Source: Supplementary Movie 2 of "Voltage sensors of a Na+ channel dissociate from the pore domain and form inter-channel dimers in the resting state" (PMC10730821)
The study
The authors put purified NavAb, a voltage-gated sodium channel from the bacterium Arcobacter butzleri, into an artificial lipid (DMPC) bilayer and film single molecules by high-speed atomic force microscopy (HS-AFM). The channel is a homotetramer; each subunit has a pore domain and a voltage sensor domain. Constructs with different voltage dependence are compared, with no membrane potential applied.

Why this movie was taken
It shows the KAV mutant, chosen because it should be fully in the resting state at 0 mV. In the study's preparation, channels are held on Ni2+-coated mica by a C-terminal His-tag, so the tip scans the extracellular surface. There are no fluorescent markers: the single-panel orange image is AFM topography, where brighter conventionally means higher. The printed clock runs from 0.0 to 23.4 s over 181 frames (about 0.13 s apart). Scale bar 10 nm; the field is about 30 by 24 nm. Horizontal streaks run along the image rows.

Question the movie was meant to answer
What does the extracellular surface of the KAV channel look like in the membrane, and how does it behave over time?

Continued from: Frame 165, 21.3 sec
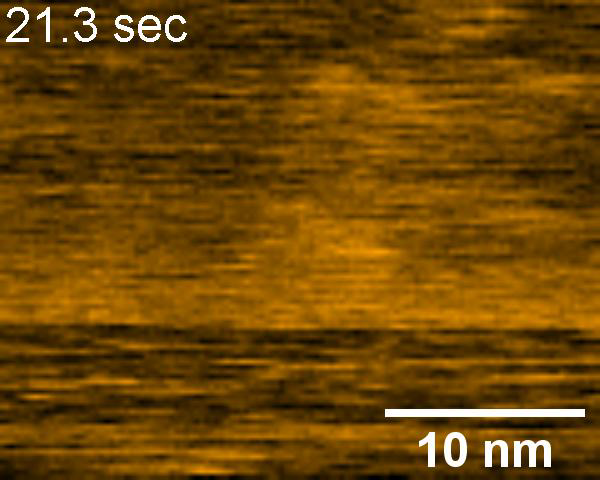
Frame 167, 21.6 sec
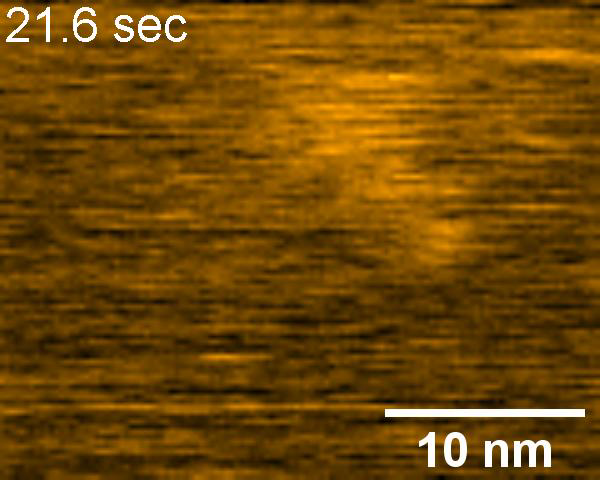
The channel preparation is again readable as three protein bodies by 21.4 s, so the faintness at 21.3 s was poor tip contact and not protein leaving. The lower body now lies about 4 to 5 nm nearer the right-hand one, assuming it is the same domain, and by 21.6 s it has moved less than 1 nm further. The upper body shifts only about 1 to 2 nm at first, so drift of the whole field does not explain this. Independent wandering again fits loosely tethered domains.

Lower material extends from the upper body at 21.4 s and forms a patch roughly midway to the lower body at 21.6 s, the two bodies being about 7 to 8 nm apart. The chain recalls the four-spot row at about 18 s, so the patch may be another pore domain or a flexible link; separate proteins could also line up this way. The right-hand body is clear at 21.4 s, then reduced to streaks at 21.6 s, so its position is uncertain. No fourfold pore is resolved.

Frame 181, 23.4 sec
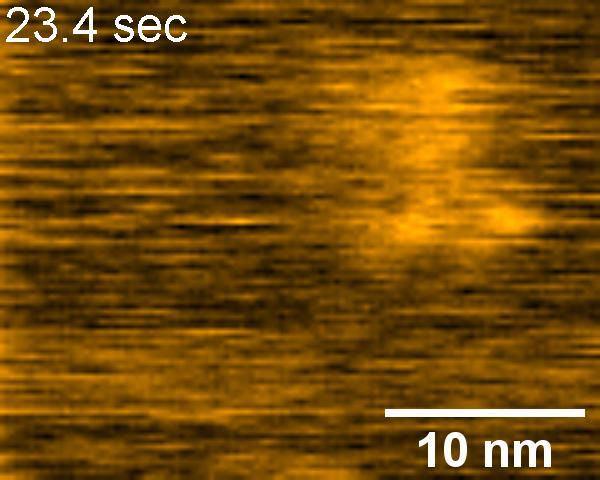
The channel preparation swings between spread and joined arrangements, ending with its parts drawn back together, so the separated bodies probably remain linked. At 21.8 s the chain seen at 21.6 s is gone. From then until 22.9 s the upper and lower bodies stay roughly 7 to 9 nm apart, and low material between them comes and goes.

From 23.0 s the gap fills: a bent row is seen at 23.0 s, a low bridge at 23.1 s and a row of four spots at 23.3 s. At 23.4 s the row has tightened to four high spots of nearly equal height, 3 to 4 nm from their neighbours, close to the pore-domain spacing I estimated in the compact channel. Four pore domains of one tetramer regathering in an open row, not yet around a central pore, are therefore my best guess. The total raised protein recovers with them, so the low signal since about 19 s was at least partly poor imaging or mobile protein.

This return favours linked subunits over separate proteins, which should diffuse apart, though chance contact is possible. Voltage sensors are not identified, and S4 position and pore closure remain unproven. Over the movie the KAV channel's extracellular face looks loose and changeable.

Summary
NavAb is a tetramer whose four pore domains surround one central pore, each joined by an S4-S5 linker to a peripheral voltage sensor domain. KAV should keep its sensors at rest at 0 mV, the condition used here. From 0 to about 9.5 s one compact, lopsided assembly, roughly 7 to 10 nm across, held three peaks at corners about 3 nm apart, with a low arm beyond the open corner. From about 9.8 s it loosened, then was repeatedly drawn out to about 10 nm and regathered, with a stretched ring around 14.3 to 14.7 s. After partial rejoining at 16.5 to 16.8 s it parted again, formed a bent row of four spots at 17.8 to 18.2 s, and then stood mainly as two parts 9 to 11 nm apart. Three bodies moved independently from 20.5 s, and four spots gathered in a bent row at 23.4 s. My best guess is a pore-domain tetramer that deforms and comes partly apart without losing its link. Loose resting voltage sensors, separate proteins, tip forces and motion during scanning remain alternatives.

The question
The movie answers this partly. It shows the behaviour better than the structure: the extracellular face is irregular and changeable, compact at 0.0 and 9.0 s, ring-like at 14.3 s, in separate bodies at 20.8 s and in a joined row at 23.4 s. The three early peaks match the spacing of the four-peak ring in the study's wild-type movie, which suggests that what stands highest here is mostly pore domain. The total raised protein hardly changed while the assembly spread between 10 and 17 s, as expected if one assembly deforms. It fell to about half after 19 s, when imaging was also poorer. Four equal subunits around a pore are never resolved, and no voltage sensor can be assigned with confidence. The movie does not show S4 position or pore closure. The wild-type ring stays recognisable for about 40 s, but comparing single molecules scanned under different conditions does not prove an effect of the mutation.

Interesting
The assembly stays compact for nearly 10 s, then loosens with no potential applied at any time. Resting sensors that no longer pack against the pore might leave the pore domains poorly braced, or the tip might pry them apart. My confidence is low with one molecule; dwell times at several tip forces would help, as would comparing constructs.

Separated bodies approach again (16.5 and 23.4 s), suggesting a flexible link. In the related channel NavMs a flexible region joins the pore to a four-helix C-terminal bundle (PMC3791462), which could hold parted pore domains from below. My confidence is moderate that the bodies move relative to each other and low that they are linked. Crosslinking neighbouring pore domains through cysteines should stop the spreading if the bodies are pore domains; crosslinking sensor to pore would test whether sensors brace them.

The voltage sensors are the missing part. If they have left the pore, they may be too mobile to image, or they may associate with sensors of other channels, which could couple gating. A possible neighbour appears at the field edge from 9.0 to 9.5 s. This is speculative; wider fields at different protein densities, and crosslinking between sensors, would test it.

